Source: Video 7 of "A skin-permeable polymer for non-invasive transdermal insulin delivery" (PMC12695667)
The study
The authors attach insulin to a water-soluble polymer called OP, whose charge depends on pH, and test whether and how the conjugate (OP-I) moves through skin layers, using cultured cells, spheroids, mice and minipigs.

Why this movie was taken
It belongs to the part on how OP-I behaves among living epidermal cells, below the outer dead layer of the skin. The cells are HaCat, an immortal human keratinocyte line, grown in a dish. Green is NBD-C6-HPC, a fluorescent lipid used to stain cell membranes. Red is OP-I labelled with the dye Cy5 (dose equivalent to 1 µg/ml Cy5). Yellow is where the two colours overlap. It is a single merged confocal view, 29 frames of 512 by 512 pixels; the methods mention maximum projection. Time-lapse imaging began right after OP-I was added. There is no untreated control in the view. Frame interval and total duration are not stated, and no clock or scale bar is visible in the frames supplied.

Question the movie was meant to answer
Where is the red-labelled conjugate relative to the cells and their membranes, and does its position or amount change over time?

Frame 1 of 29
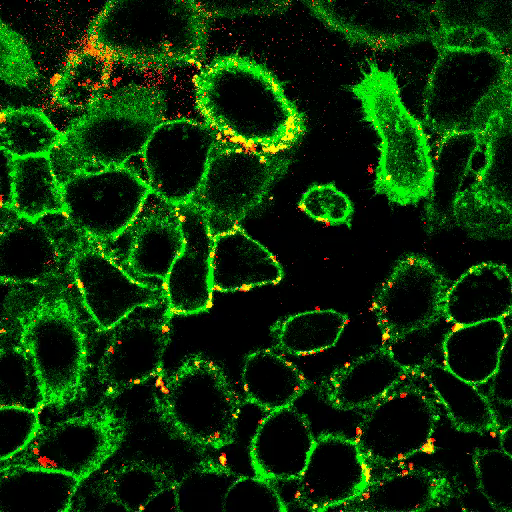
Keratinocytes build the living epidermis, where each cell is bounded by a lipid membrane and joined to its neighbours. A molecule crossing this layer can travel between cells, along their membranes, or through them after endocytosis. Insulin could also dock on its receptor at the surface, while the OP polymer's pH-dependent charge could govern how tightly it holds to lipids. The movie asks which of these places OP-I occupies, and for how long.

Here the HaCat cells form cohesive patches around cell-free gaps. NBD-C6-HPC outlines their plasma membranes and leaves most interiors dark; hazier cells are probably sectioned near their surface or have begun internalising the lipid. One elongated cell bristles with fine protrusions, as a spreading or retracting cell might.

OP-I has already reached the cells. It sits mainly as puncta on outlines and at cell–cell junctions, often overlapping the membrane lipid, and most densely along one rounded cell's border with its neighbour. Fainter specks lie between cells in one region, and most cell interiors hold little. This patchiness suggests local clusters on membranes, although puncta just inside the edge could be early endosomes. Overlap at this resolution cannot separate the two, nor show receptor binding.

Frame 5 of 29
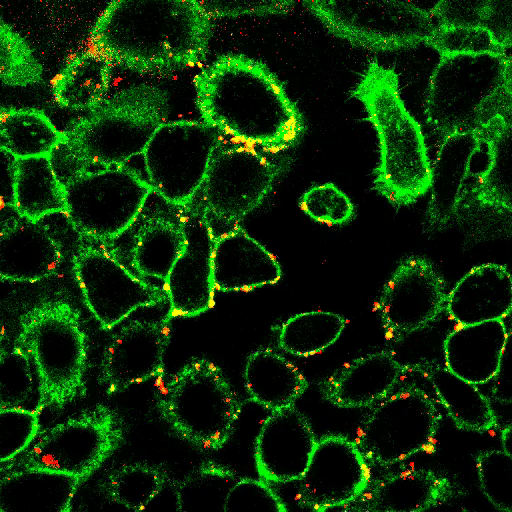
OP-I is being held at particular membrane sites rather than flowing freely over the cells. The dense deposit between the rounded cell and its neighbour persists, as do most junctional puncta, and at one junctional corner below the gap-facing cells the overlap with NBD-C6-HPC grows. Signal on the rounded cell's far rim weakens, however, as does the haze in the nearby intercellular space. Two clumps outside the cells disappear, one beside the elongated cell, so they were probably loosely attached or floating. Repeated binding and release at membranes, with clustering where cells touch, would fit, but so would a small focal shift, since several hazy cells also fade.

Some cells in the lower patch carry OP-I puncta within a granular, lipid-stained ring around a dark oval, probably cytoplasm around the nucleus. Those puncta may be early endosomes, although folded surface membrane could look similar. OP-I does not visibly spread into the dark centres.

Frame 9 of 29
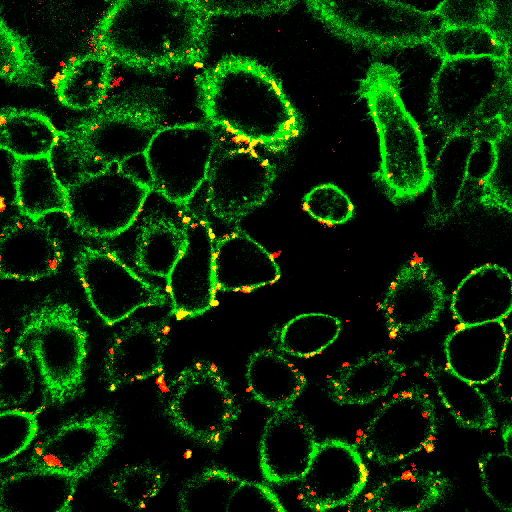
OP-I keeps collecting at exposed cell surfaces while the diffuse pool between cells shrinks. The haze beside the small speckled cell in the upper patch falls more than threefold, to scattered specks, but bright puncta on that cell's rim remain. A new clump touches the tip of the granular cell across the gap, having lain free just beside it one frame earlier. Others collect on the gap-facing edge of the triangular cell and at the ends of the small isolated cell. These membranes probably capture conjugate or small aggregates from the medium, so OP-I does not need a cell–cell contact to bind.

The junctional deposits and the puncta in granular rings mostly hold their positions, with no march toward the dark centres, although the dense border cluster at the rounded cell dims by about a fifth. That favours attachment, or slow uptake, over rapid transport inward. A clump carrying both OP-I and NBD-C6-HPC appears abruptly in a cell-free space, and could be shed membrane or an aggregate that picked up lipid dye.

Meanwhile the cells draw apart: their outlines now enclose about 65% of the view, against 70% at frame 5. They may be retracting, or the focal plane may be rising toward narrower parts of the cells.

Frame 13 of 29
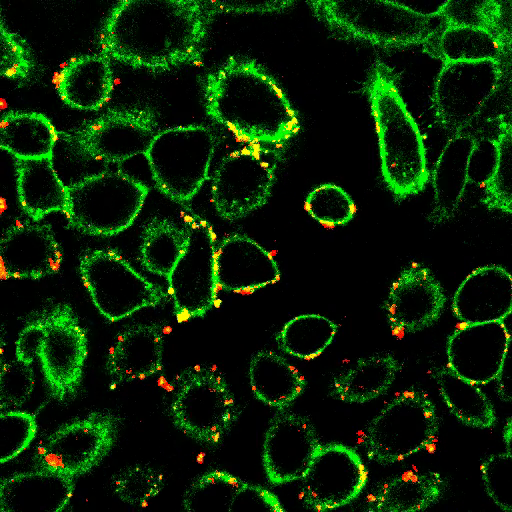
OP-I is now mostly on membranes, and exposed surfaces go on gaining it while the cells separate. The triangular and small isolated cells each carry about 40% more than at frame 9, whereas the rounded cell's border cluster stays level and the last specks around the small speckled cell nearly vanish. The clump at the granular cell's tip is lost within a frame or two, so that contact was brief; in the latest frame a fresh piece touches the opposite end. The clump in the cell-free space wanders by less than a cell's width but stays nearby, as a loosely tethered aggregate might.

The elongated cell tapers at its spiky end, reshaping or leaving the focal plane. At its blunt end, an OP-I punctum that had sat on the rim since the first frame gives way, around frame 11, to a similar one just inside the outline, which is already dimming. It could be one deposit being taken in, or conjugate on the upper or lower surface.

Clear gaps now open between many neighbours, and cell outlines enclose about 59% of the view. NBD-C6-HPC looks more granular around several dark centres, consistent with lipid uptake or with sections nearer the cell surface.

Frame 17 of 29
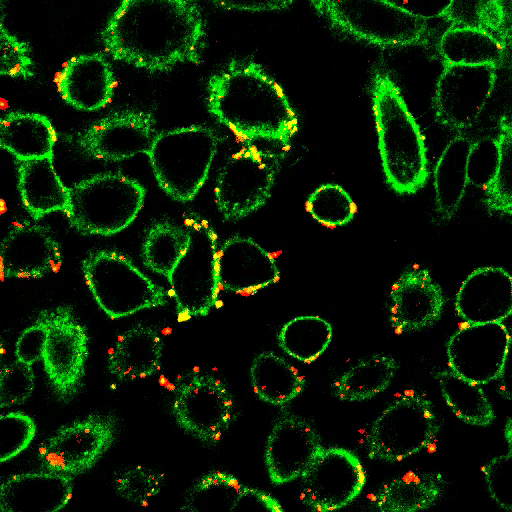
OP-I goes on exchanging between the medium and cell surfaces. The clump beside the small speckled cell in the upper patch, now a clear ring, comes onto its rim and gains overlap with NBD-C6-HPC, consistent with docking at the membrane, though overlap alone cannot show insertion or uptake. Release also occurs: the bright piece touching the underside of the granular cell across the gap lets go, breaks down nearby and is lost, while the clump it touched remains. The clump in the cell-free space leaves view after nine frames close to one place, so it was probably loosely tethered. The triangular cell's clump extends outward, perhaps by adding material or reorienting.

Junctional deposits persist and most dark centres stay nearly empty of OP-I. In the lower-left granular cell, however, a few specks now lie at the inner edge of its lipid-stained ring, beside the dark oval. They could be endosomes, or conjugate on a part of the upper surface that has come into view.

The punctum inside the elongated cell is gone, so it gives little support for lasting uptake. This cell's tip loses most of its spikes, the oval cell rounds, and thin strands linking cells in the upper patch fade. Retraction or a rising focal plane could explain this.

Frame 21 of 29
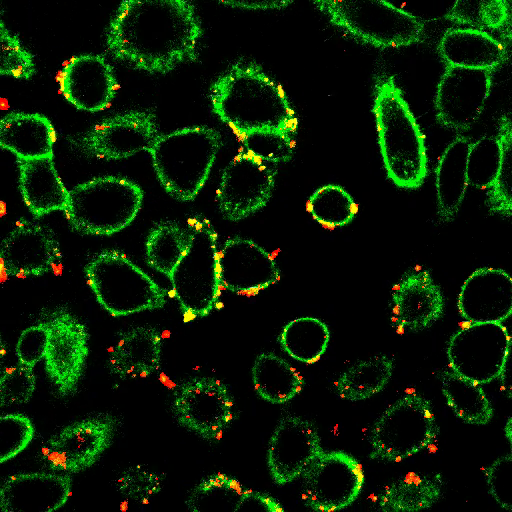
The cell surface reorganises around OP-I that mostly stays attached. Between the large rounded cell and the neighbour below it, a narrow crescent steadily opens into an oval compartment outlined by NBD-C6-HPC, with a dark interior. One of these cells may be inflating a bleb, as cortical weakening and internal pressure can do, or a small separate cell may be moving into focus. OP-I clusters stay along the surrounding membranes and on the compartment's rim, and its interior does not fill.

The small isolated and triangular cells keep their deposits. The dense clump that lay at the contact between two lower granular cells now sits in clear space between their withdrawn outlines, perhaps held by thin membrane or the dish. In the lower cell-free space a clump appears, drifts and breaks into faint specks without docking, while another settles below a small speckled cell at the lower edge.

OP-I in the inner part of the lower-left granular cell more than doubles as its dark centre narrows. Across the gap, the granular cell's centre gains its first OP-I specks just as lipid stain spreads over it. A section rising onto the cells' upper surface would show both together; endocytosis remains possible. The elongated cell's blunt end draws in slightly and fine spikes return at its tip.

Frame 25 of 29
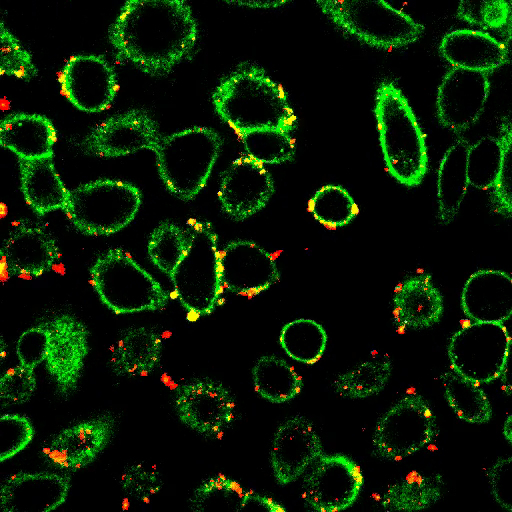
OP-I deposits stay on membranes while the cells' profiles go on changing, but the amount diverges from cell to cell. The small isolated cell gains about a tenth more, whereas the OP-I around the large rounded cell's border falls by roughly a fifth. The compartment beside that cell keeps widening and now has a continuous NBD-C6-HPC outline around a clear dark interior that OP-I does not fill. With no visible neck, a separate cell entering the focal plane now seems at least as likely as a bleb.

Capture from the medium probably continues: an OP-I punctum reaches the side of the elongated cell's blunt end one frame before this one and is now on its rim. A clump carrying both labels passes beside the small isolated cell and is gone by the next frame, so proximity alone does not ensure binding.

Inside the lower-left granular cell, OP-I grows from specks into a distinct cluster, with over half as much again as at frame 21. The granular cell across the gap also carries more specks over its centre, where lipid stain thickens in step. Both fit upper membrane coming into view, or slow uptake; one section cannot tell. Cells that still show dark centres have almost no OP-I there.

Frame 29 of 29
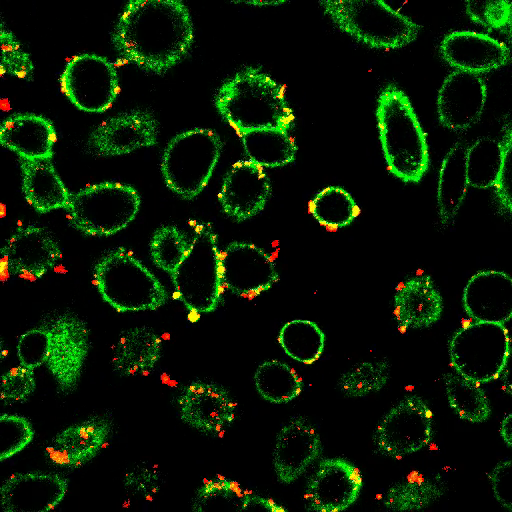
Membrane-held OP-I keeps its place to the end, even as some cell–cell contacts thin. In the upper patch, the tether between the hazy cell and its oval neighbour narrows, breaks and leaves a clear gap. The cells may be pulling apart, or the tether may have left the focal plane. Both keep OP-I puncta along their edges, while deposits persist at the rounded cell and strengthen around the small isolated cell.

Exchange with the medium continues: a patch carrying both labels appears late between a round cell and the large upper cell, and extra material joins the triangular cell's clump. A double-labelled clump below that cell drifts off and disappears. The punctum inside the elongated cell is lost almost at once.

The clearest inward-lying signal is in the lower-left granular cell, where the inner OP-I cluster grows by about 70% over these frames and overlaps more with lipid. Its lower granular neighbour also gains puncta over its shrinking dark centre. These may be endosomes, or OP-I on upper membrane as the section nears the tops of the cells. The dark interiors still visible, and the widened compartment, stay empty. Overall, the movie supports persistent, patchy membrane association without obvious bulk entry; limited endocytosis remains possible, and receptor binding is untested.

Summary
Keratinocytes hold OP-I in patches at their surfaces. Only frame order is available as time. In frame 1, OP-I already dots outlines and junctions, densest at the large rounded cell's border, with haze around the small speckled cell. That haze falls to about a sixth by frame 9 and has mostly gone by 13, while membrane deposits stay. Cells then diverge: OP-I on the small isolated cell roughly triples from frame 1 to 29, on the triangular cell it more than doubles by frame 17 and then levels off, and around the rounded cell it falls by half. Other clumps dock, drift or leave, as expected if binding ranges from firm to loose.

Meanwhile the cell patches open up steadily: outlines enclose about 74% of the view in frame 1 and 41% in frame 29, and many become smaller and rounder. The cells could be retracting, but focal drift must weigh heavily. The elongated cell changes from a spiky, filled profile to a smooth ring, while several lower cells change from rings to filled discs. A plane rising through cells of different heights would produce both. Some rounding may still be real.

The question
Partly answered. OP-I lies mainly at or beside cell membranes, often overlapping NBD-C6-HPC, in every frame. Its main sites are largely stable, and interiors that remain dark never fill: OP-I puncta cover less than 0.4% of them at any sampled time. Its amount changes locally, in both directions; total uptake cannot be read from one section. The main exception lies in the lower-left granular cell, where OP-I appears in the inner part of the profile from about frame 11 and grows about sevenfold from frame 17 to 29. In the granular cell across the gap, OP-I reaches the centre only as lipid stain fills it (frames 19–29), which favours upper membrane entering the section, though endosomes remain possible. The movie cannot separate insertion from docking, test receptor binding, show movement through cell layers, or assign any change to OP-I without a control.

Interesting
First, OP-I clumps stay in place as outlines draw in, notably at the former contact between two lower granular cells (frames 9–29). They may cling to retraction fibres, shed membrane or the dish. Confidence is high that they persist, low on the cause. Z-stacks with actin and matrix labels would test this.

Second, clear lipid-bounded compartments appear beside the large rounded cell and the lower-left hazy cell, distinctly by frames 21 and 17. They could be blebs from stressed cells or neighbours entering focus. Confidence is low. Z-stacks with nuclear and viability dyes, plus untreated and laser-only controls, would decide.

Third, OP-I is uneven and grows more so: the small isolated cell keeps gaining while the rounded cell loses. Cells may differ in surface charge, lipids, receptor or exposed area, aggregates may land by chance, or the section may cross different heights. Confidence is moderate in the pattern, low in the cause. Labelled OP alone, excess unlabelled insulin, altered pH and aggregate-filtered OP-I would separate the binding causes, and z-stacks would test the section.

